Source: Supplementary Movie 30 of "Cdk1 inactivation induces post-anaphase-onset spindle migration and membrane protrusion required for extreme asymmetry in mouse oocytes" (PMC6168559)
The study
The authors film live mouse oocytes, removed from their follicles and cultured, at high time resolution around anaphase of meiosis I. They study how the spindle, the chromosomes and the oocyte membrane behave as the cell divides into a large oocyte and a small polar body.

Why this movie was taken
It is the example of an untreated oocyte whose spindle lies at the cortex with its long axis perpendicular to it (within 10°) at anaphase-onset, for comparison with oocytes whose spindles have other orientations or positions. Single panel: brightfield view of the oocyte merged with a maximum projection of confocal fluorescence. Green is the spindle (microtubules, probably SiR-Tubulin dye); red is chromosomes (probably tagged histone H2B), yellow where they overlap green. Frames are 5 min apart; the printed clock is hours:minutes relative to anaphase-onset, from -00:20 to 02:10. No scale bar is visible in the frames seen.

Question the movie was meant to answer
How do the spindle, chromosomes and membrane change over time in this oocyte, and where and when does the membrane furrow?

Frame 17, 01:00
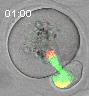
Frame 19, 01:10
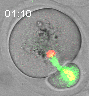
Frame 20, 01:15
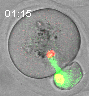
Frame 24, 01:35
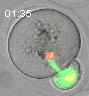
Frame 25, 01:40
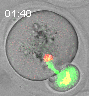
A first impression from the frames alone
The polar body's lobe and chromosome swings look like an alternating oscillation that may speed up, rather than random blebbing. Seen: from 01:35 to 02:00 the tubulin-poor lobe appears on opposite flanks in nearly every successive frame, and the chromosomes or tubulin mass often take the other side. Earlier the chromosomes take longer to go from one flank and back: near one flank at 00:55, the other at 01:05-01:10, back at 01:15, across at 01:25, back at 01:30. The alternation breaks at 02:05 and the outline is smooth at 02:10. Known: in other dividing cells, two polar cortices can alternate in contraction when cortical tension is unbalanced. Inference: two ends of one small compartment may be coupled through cytoplasmic pressure, giving a relaxation oscillator. The notes treat the swings as irregular blebs. Flipping at every frame is the fastest change 5-minute sampling can show, so the true period could be about 10 min or much shorter, and the apparent speeding-up could be aliasing.

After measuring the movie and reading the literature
A newborn polar body sloshes side to side
In one mouse egg (1 of 1 filmed late enough), the small polar body repeatedly bulges on one flank and then the other while its chromosomes shift about, but whether this is a rhythm or irregular blebbing cannot be told from pictures five minutes apart.

The tests that would show an oscillator either cannot be run here or came out against it. No movie opened covers a second small polar body late enough (0 of 5), and 5-min frames cannot define a 10-min period. When I repeated the alternation test without hand-tracing, using only fluorescence positions, it was not significant after window correction (tubulin p .21-.28, chromosomes .16-.20). Limited to the time before the bridge is lost, it also fails (p .21). Speeding-up is unsupported (p .27-.29).

What is seen, in one oocyte, is striking motion. After anaphase the first polar body stays tied to the egg by a thin microtubule bridge. From 00:55 a tubulin-poor lobe appears on one flank, later on the other, and the chromosomes swing by up to about 20 degrees between frames, with three large reversals. I traced the outline, unblinded, on the overlay-free blue channel. The outline bulges on the lobe side (r = .79). Lobe and chromosomes tend to opposite sides (r = -.63 to -.77), but in only 11 of 16 frames by sign. The lobe changes side at all five steps between 01:35 and 02:00, as the first reader said, yet at only 7 of 15 steps overall. In the traced series this run beats shuffled order (lobe p .011) and survives added tracing noise; the outline alone does not (p .70).

I therefore favour irregular contractile blebbing or sloshing. Notches beside the lobe fit blebs. The cause is untested: this movie has no actin or myosin marker. Opposite changes on two flanks would follow from a closed compartment, although the half-area trade-off is itself not significant (p .12).

Movies 3, 6, 7 and 13 end 35-65 min after anaphase; none of the three measured reverses. Movie 31 has no small polar body. The paper uses Movie 30 for migration and furrowing; Figs 1, 3, 8, Supplementary Figs 1 and 9, the legends and the text searched do not report the swings. The nearest paper opened, PMC8654997, shows bleb-driven chromosome oscillation between daughters; mouse embryo cortical waves are far faster (PMC8982894). What is left as new is the setting, in one cell.

Decisive test: 5-10 s 3D imaging of many polar bodies from 45 min until after bridge loss, with actin and myosin reporters.

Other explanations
1) Antiphase relaxation oscillator, period near 10 min (earlier about 20 min). For: 5 of 5 flips in frames 24-29; traced series p .01-.03, stable to added noise. Against: tracing-free p .16-.28, before bridge loss p .21; outline p .70, speeding-up p .27-.29; no second cell. Probability 0.1.
2) Faster periodic waves aliased by 5-min frames. For: mouse embryo cortical waves have 80-150 s periods (PMC8982894). Against: nothing here tests it. Probability 0.1 as a periodic process; irregular fast blebs belong to the best explanation.
3) Whole-PB rocking or registration error. For: left and right limits shift together (r=.67). Against: bridge vs outline r=-.46, though that series includes two bridge-less late frames. Probability 0.05.
4) Rotation of a lobed PB seen in projection. For: fluorescence is a maximum projection. Against: successive outlines differ in kind, not only mirrored. Not tested in 3D. Probability 0.05.
Early degeneration or light damage could be the reason for blebbing under any of these. For: bright rim gaps and folds in frames 28-31. Against: swings start about an hour before the bridge goes. Untested; about 0.15 as a contributor.

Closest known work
Nearest, opened at passages: PMC8654997. In dividing MDCK cells, relaxing one pole gives a large bleb, cytoplasmic flow and back-and-forth chromosomes; it cites Sedzinski 2011. SAME: bulging and swinging chromosomes late in division. DIFFERS: exchange between two daughters, perturbed mitotic cells. LEFT AS NEW: repeated flank-to-flank bulging and chromosome swings inside one polar body of an untreated oocyte, in one cell.
PMC8982894, opened at passages: cortical waves of 80-150 s in mouse embryos. SAME: mouse, periodic contraction. DIFFERS: blastomeres, no chromosome swings.
PMC3179692, opened at passages: myosin-dependent cap protrusion in second PB extrusion; no alternation in the passages read.
PMC4709586, abstract only: actomyosin droplets deform repeatedly without marked periodicity.
Ten searches found no flank-to-flank swinging in a polar body.

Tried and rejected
Rejected: the statement in my first report that alternation is confirmed; tracing-free tests give p .16-.28 and the pre-bridge-loss test p .21. Speeding-up: not supported. Bridge alternation: p .003 became .15 once bridge-less frames were removed. Automatic contour: failed. Duplicate frames: excluded. Not run: fast 3D imaging, myosin inhibition, blinded second tracing, late window in a second cell (five-movie limit used). No power spectrum, because the candidate period is at the Nyquist limit.

